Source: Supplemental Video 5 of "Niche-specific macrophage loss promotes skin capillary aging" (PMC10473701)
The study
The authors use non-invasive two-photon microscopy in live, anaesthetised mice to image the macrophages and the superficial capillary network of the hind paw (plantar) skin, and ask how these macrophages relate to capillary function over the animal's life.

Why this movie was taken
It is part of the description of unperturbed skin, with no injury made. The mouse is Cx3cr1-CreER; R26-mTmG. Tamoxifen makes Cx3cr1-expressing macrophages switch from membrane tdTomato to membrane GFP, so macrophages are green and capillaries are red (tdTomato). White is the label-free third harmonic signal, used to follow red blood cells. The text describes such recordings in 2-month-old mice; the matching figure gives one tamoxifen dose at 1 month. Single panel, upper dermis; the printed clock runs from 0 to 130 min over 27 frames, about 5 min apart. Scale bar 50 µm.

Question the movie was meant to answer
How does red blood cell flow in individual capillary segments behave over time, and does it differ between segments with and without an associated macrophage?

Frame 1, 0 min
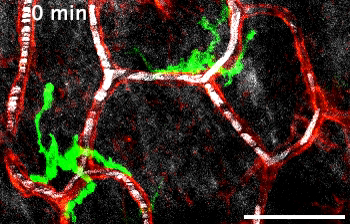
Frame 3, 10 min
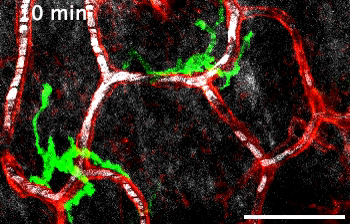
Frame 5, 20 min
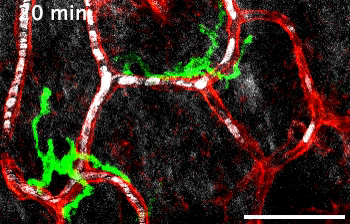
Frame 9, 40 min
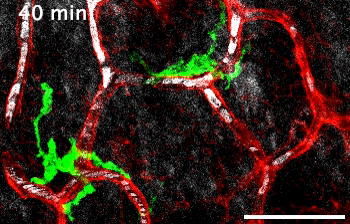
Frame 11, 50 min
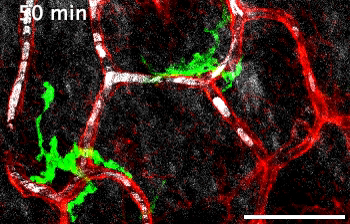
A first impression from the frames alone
One unlabelled loop stays stalled for the whole recording inside a network that keeps flowing. Seen: the patch midway down the loop holds nearly the same place for 130 min, and a second patch at the bend is nearly fixed from about 40 min. Connected segments rearrange their cells between most frames. Known: capillary stalls usually matter when they outlast seconds to minutes, because lost flow can lead to pruning. Inference: a spontaneous, long-lived obstruction exists in uninjured young skin, in a segment without a labelled macrophage. This fits macrophage support of perfusion, but it is one loop, and network geometry could explain it.

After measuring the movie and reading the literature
One skin capillary loop stays blocked two hours
In uninjured mouse skin, one capillary loop holds a blood-cell-sized body in place for 130 minutes, and a second for at least 90, while neighbouring vessels keep exchanging cells; the source paper's own figure already marks both as obstructed.

Two limits first. No test here separates the causes of the stall, and no plasma tracer or line scan exists for this field, so plasma flow past the cells is untested. One test also went against my first reading: the loop is not narrower than its neighbours.

What is seen is firm but small: 1 of 10 segments, in one movie. In an outer capillary loop of uninjured plantar skin, a red-cell-sized body keeps its place in 27 of 27 frames, moving 3.3 µm at most. In the other nine segments no body keeps its place for more than 3-4 frames. A second body, at the bend, is present in 24 of 27 frames and in all 19 from 40 min. Before that it comes and goes, so I claim at least 90 min for it, not 130. The loop's profile correlates 0.80 with itself at 65 min. Correlation alone is not decisive, because two sparse vessels also score 0.5-0.76 between consecutive frames.

The lower limb is not part of the stall. A slug there held place from 15 to 25 min, moved on and was gone at 50 min. The diagonal and exit vessel also flow thinly. This side of the network is slow, and the loop is its extreme.

I read this as a standing red cell stall (inference, about 85%). Its cause is open. Red-label width is 4.0-4.5 µm between the two bodies and 5.4 µm overall, against 4.0-5.9 µm in flowing segments, so general narrowing is not supported. Low driving pressure remains the leading cause, with lack of macrophage support possible. Here 1 of 6 segments away from green is stalled and 0 of 4 with green, which decides nothing; two of the six flow well. In media-3 a short segment touched by a macrophage stays stalled for 50 min. That does not contradict the paper, which reports a difference in rate.

The finding is in the source paper. Its text cites this movie for obstructed flow in macrophage-free capillaries. Figure 1d puts arrowheads on both loop bodies, matching frames at 25-35 min by eye. Figure 1e counts segments, Figure 2 links low macrophage coverage to pruning, and Extended Data 4 shows less flow after depletion. The Nature legend names inconsistent and obstructed flow in this video. Long spontaneous obstructions and later pruning are known in mouse cortex.

What is left is a duration: 130 min for one loop, while three other arrowed sites move or clear. It is a useful caution for short stall scores, but low in novelty.

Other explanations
1. Network geometry, low driving pressure (about 45% as main cause, overlaps with the others): diagonal, lower limb and exit vessel on the same side are also sparse and intermittent (10, 29). Flow direction and pressure not measured. 2. Narrowed lumen: not supported by red width (29); a local constriction below resolution stays possible. 3. Trapped leukocyte, debris or another third-harmonic object: about 10%; no cell marker to test it. 4. Drift, focus or bleed-through: rejected for position (10, 27); focus may explain part of the brightening, as background rises from about 18 to 26 (12). 5. Cells passing unseen between frames: under 5%; needs the same site refilled 27 times. A line scan would be the test and does not exist here. 6. Coverslip or anaesthesia: possible; the paper finds no coverslip effect on counts of flowing segments (8), anaesthesia not tested there as far as read. 7. Unlabelled macrophage beside the loop: untested.

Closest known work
Nearest: PMC10473701 (opened), the same loop marked as obstructed with the same macrophage reading; left as new is only the measured duration (130 min rather than 10). PMC12675291 (opened, passages), Nature version: same claim; its legend to this video says to note inconsistent and obstructed flow in segments without macrophages, which already covers the mix of slow and blocked segments. PMC5919759 (opened, passages): spontaneous cortical obstructions over 20 min (2 in 20,334 capillaries in 2 h), same rate awake and under isoflurane, 30% of obstructed capillaries pruned by 21 days; brain, not skin. PMC4059650 (opened, passages): third harmonic imaging of red cells, method only. PMC10495839, PMC12340613 (openings only): brief cortical stalls.

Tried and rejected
Loop as the narrowest segment: rejected after measuring flowing segments (29). Whole outer path stalled: rejected (27). Drift and bleed-through: rejected (10, 27). Two bodies fixed for the full 130 min: narrowed, one is 27/27, the other 24/27 (29). Correlation alone as proof: weak, since it is also high in the sparse lower limb and exit (10, 29), and in media-3 non-stalled boxes reach 0.82-0.99 between some frames, against 0.65-0.90 in the stalled one; only the 0-to-50-min value separates (0.78 against 0.16-0.46; 20). Stalls only in macrophage-free segments: not supported, media-3 stall lies 1 px from green (20, 21). Loop far from any macrophage: qualified, origin 6-8 µm from green, beyond the bend 19-33 µm (12).

